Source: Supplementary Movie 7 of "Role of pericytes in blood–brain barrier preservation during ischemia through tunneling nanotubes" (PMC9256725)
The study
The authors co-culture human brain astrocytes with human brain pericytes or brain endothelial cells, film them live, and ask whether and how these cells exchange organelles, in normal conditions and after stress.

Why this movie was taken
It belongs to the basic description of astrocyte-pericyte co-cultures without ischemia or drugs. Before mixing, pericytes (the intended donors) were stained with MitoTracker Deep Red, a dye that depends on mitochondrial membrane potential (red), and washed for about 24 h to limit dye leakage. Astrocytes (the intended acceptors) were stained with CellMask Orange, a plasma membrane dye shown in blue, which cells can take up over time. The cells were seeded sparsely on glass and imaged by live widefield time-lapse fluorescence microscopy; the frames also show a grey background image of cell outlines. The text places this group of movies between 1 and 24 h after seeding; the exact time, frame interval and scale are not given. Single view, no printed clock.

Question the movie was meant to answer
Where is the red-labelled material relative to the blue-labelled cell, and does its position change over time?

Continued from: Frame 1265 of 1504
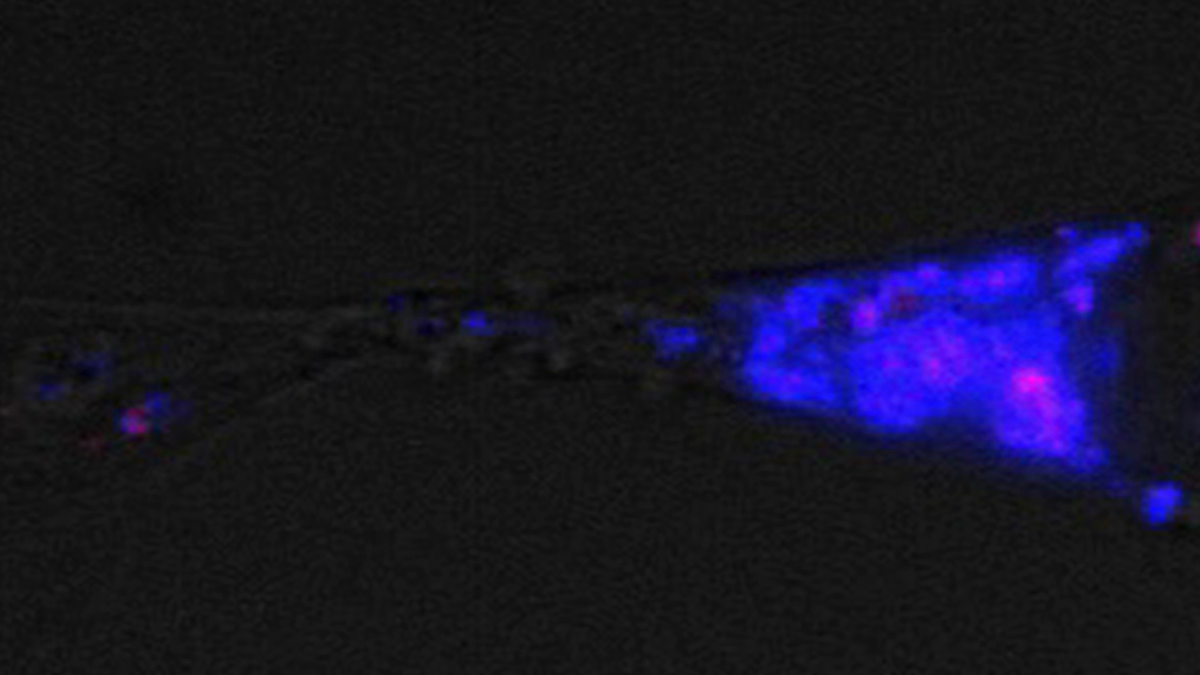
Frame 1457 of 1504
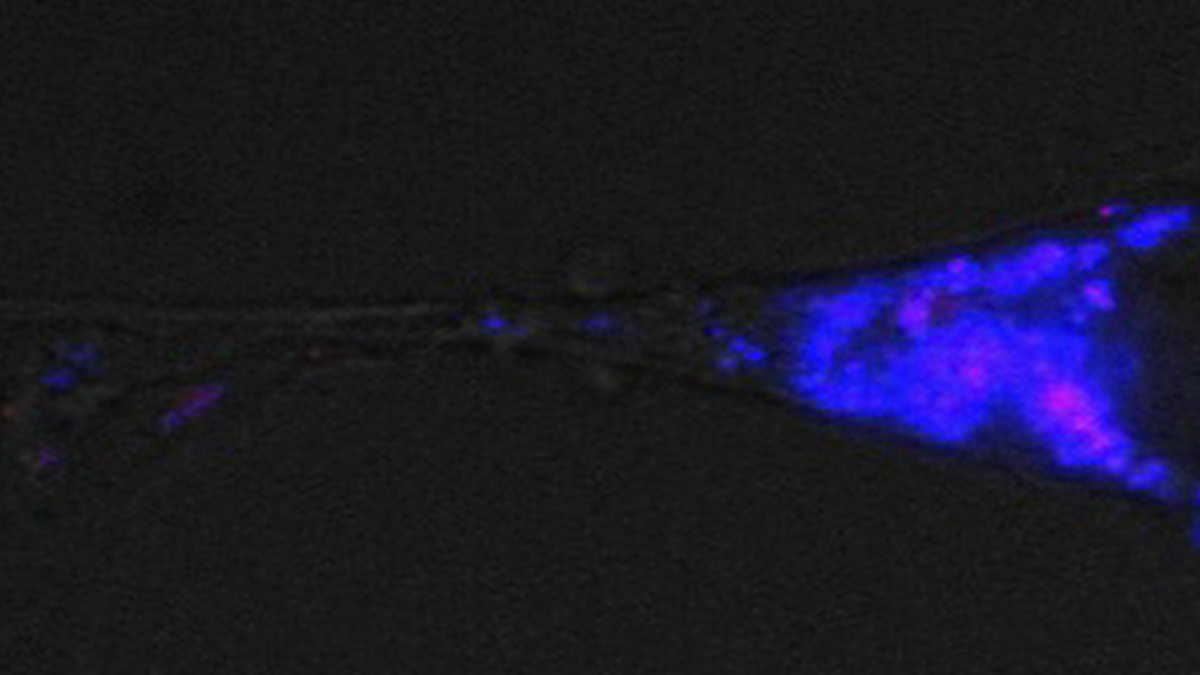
The astrocyte keeps drawing its rear forward while its tail thins into a longer, smooth strand, probably a retraction fibre that remains attached behind it. The rear edge of the dense cytoplasm advances steadily, whereas the farthest obvious CellMask punctum in the tail moves only about a third as far, so the tail lags again.

Over the rear cytoplasm, the main MitoTracker patch stretches into a beaded band toward the lower leading corner as the CellMask-rich cytoplasm narrows there along the flank of the nuclear region. The rear spot and its CellMask-poor pocket travel together, supporting a persistent association with the cell. A small MitoTracker speck advances along the upper leading margin.

Beyond the tail, the double-labelled clump splits early in the interval. One part falls back to the field edge and stays there; the other lies closer to the cell, where paired MitoTracker and CellMask spots separate, turn and finally overlap as an elongated cluster. A faint MitoTracker speck moves toward the tail along a trailing fibre, then slips back. The fibre may therefore guide or hold material, but nothing visibly enters the dense cytoplasm. The ovoid is outside this field; the wider view shows it dimmer but still at the upper margin of the nuclear region.

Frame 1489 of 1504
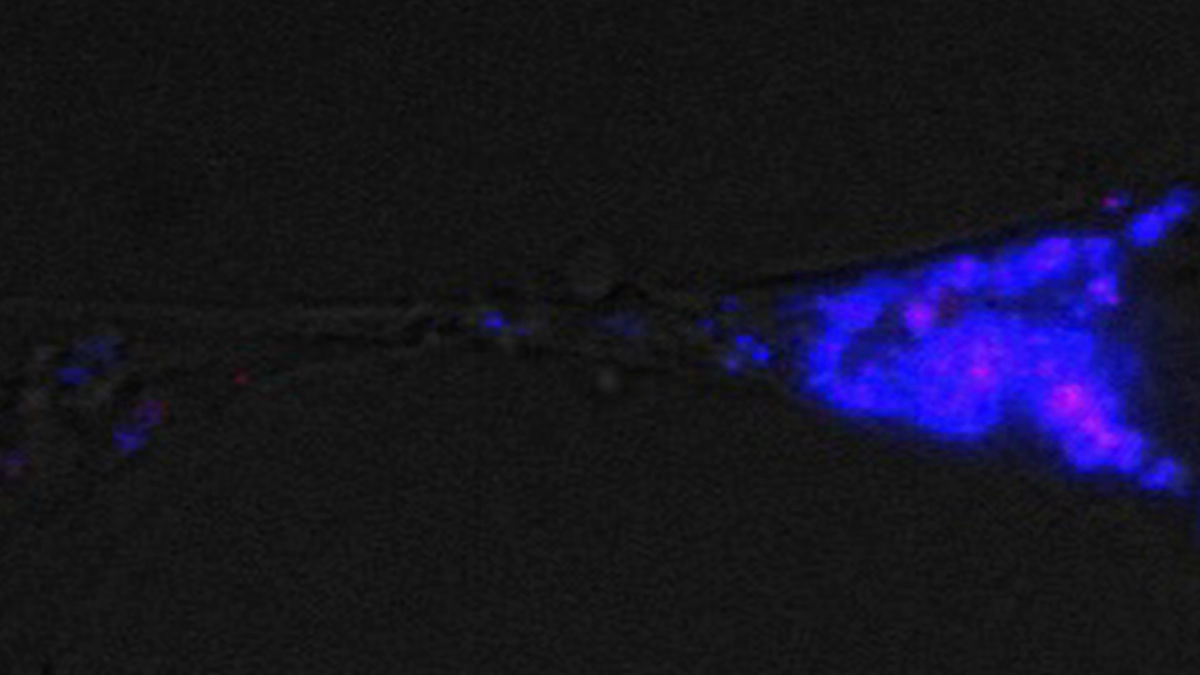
The astrocyte makes only a slight forward advance, still held by its tail: the body's rear edge edges ahead while the farthest clear CellMask punctum in the process stays put. A CellMask-poor cleft becomes clearer between the rear rim and the rounded central mass, probably as cytoplasm repacks around organelles free of endocytosed dye. The main MitoTracker band and the rear spot with its pocket keep their places among the surrounding contents, and the upper-margin speck moves slightly forward.

Beyond the tail, the double-labelled cluster retreats again, quickly at first, then pauses. It rounds up and finally stretches so that its MitoTracker part faces the cell. Neighbouring CellMask puncta shift slightly toward the cell, so drift of the whole group is unlikely. A MitoTracker speck slips back along the trailing fibre, fades, and a similar one reappears farther out. Its earlier approach was thus not delivery. MitoTracker signal over the body remains persistently associated with the astrocyte, but its entry was never seen.

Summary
Astrocytes and pericytes, neighbours at the blood-brain barrier, were co-cultured without stress to see whether pericyte-derived material reaches astrocytes. This field is the rear of one astrocyte; the paper's wider view of the same recording (Supplementary Movie 6), with clock and scale bar, gives about 24 minutes in all.

Throughout, the CellMask-rich rear cytoplasm advances about 12 µm and the CellMask-poor region ahead, almost certainly the nucleus, about 10 µm, while the tail follows unevenly and stretches into a strand, probably because rear adhesions resist. CellMask, diffuse at frame 1, later appears as puncta and lobes (frames 427-1489), consistent with endocytic vesicles, although focus may contribute. MitoTracker patches already overlie the rear cytoplasm at frame 1; the main ones travel with it while rearranging locally.

The bright MitoTracker ovoid carries CellMask from the start. It travels about as far as the nuclear contents, with brief jumps and back-steps, and never visibly enters the rear cytoplasm. Behind the cell, a double-labelled cluster forms at the tail by frame 529, gains specks by 721 and retreats by 881. It later sheds a speck toward the cell (frames 1162-1267) and splits (1267-1297). Gathering was reversible, and no uptake was seen.

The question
The movie answers partly. MitoTracker signal lies in three places: over the CellMask-rich rear cytoplasm, over or beside the nuclear region, and in specks beyond the tail. All change position. Over the rear cytoplasm, the main patch and rear spots move with the astrocyte from frame 345 through 1489, rearranging slightly, which supports lasting association. The ovoid moves mainly with the nuclear region, leaving this field near frame 1265 but remaining at that region's margin in the wider view. Specks approach and leave the tail (frames 265-1489).

Whether the signal is inside the astrocyte remains unresolved: widefield imaging cannot separate inside from above or below. Signal was present from frame 1, so its arrival was not filmed. Leaked dye remains possible: MitoTracker, including Deep Red, passed from astrocytes to neurons without detected mitochondrial transfer (PMC13030966). CellMask bleed-through does not explain the ovoid, since CellMask puncta of similar brightness show almost no MitoTracker, but it may add to the weak signal over saturated cytoplasm.

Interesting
First, the rear cytoplasm and nuclear region move forward while, in the wider view, the distant CellMask-rich front edge does not advance. The cell is therefore shortening from behind, as in rear contraction or nuclear translocation, and drift is unlikely. The displacement is well supported; its cause is a guess. Nuclear and membrane reporters with myosin inhibition would test this.

Second, a faint MitoTracker patch lies in a CellMask-poor pocket beside a MitoTracker spot and travels with it (about frames 979-1489). This could be a mitochondrion among endocytic vesicles or material in a vacuole. Association is fairly certain; identity and origin are not. Confocal stacks with a genetically encoded pericyte mitochondrial tag and astrocyte LAMP1 would distinguish them, and the same stacks would show whether the double-labelled ovoid is membrane-enclosed.

Third, MitoTracker specks and double-labelled clumps move both ways near trailing fibres (frames 265-1489), once covering about 7 µm in some 20 seconds. The fibres may guide cargo, or hold debris shed by either cell. Bidirectional motion is clear, its mechanism is not. Kymographs, actin and tubulin markers with inhibitors, the migrasome marker TSPAN4 and swapped donor labels could separate transport, recoil and shedding.

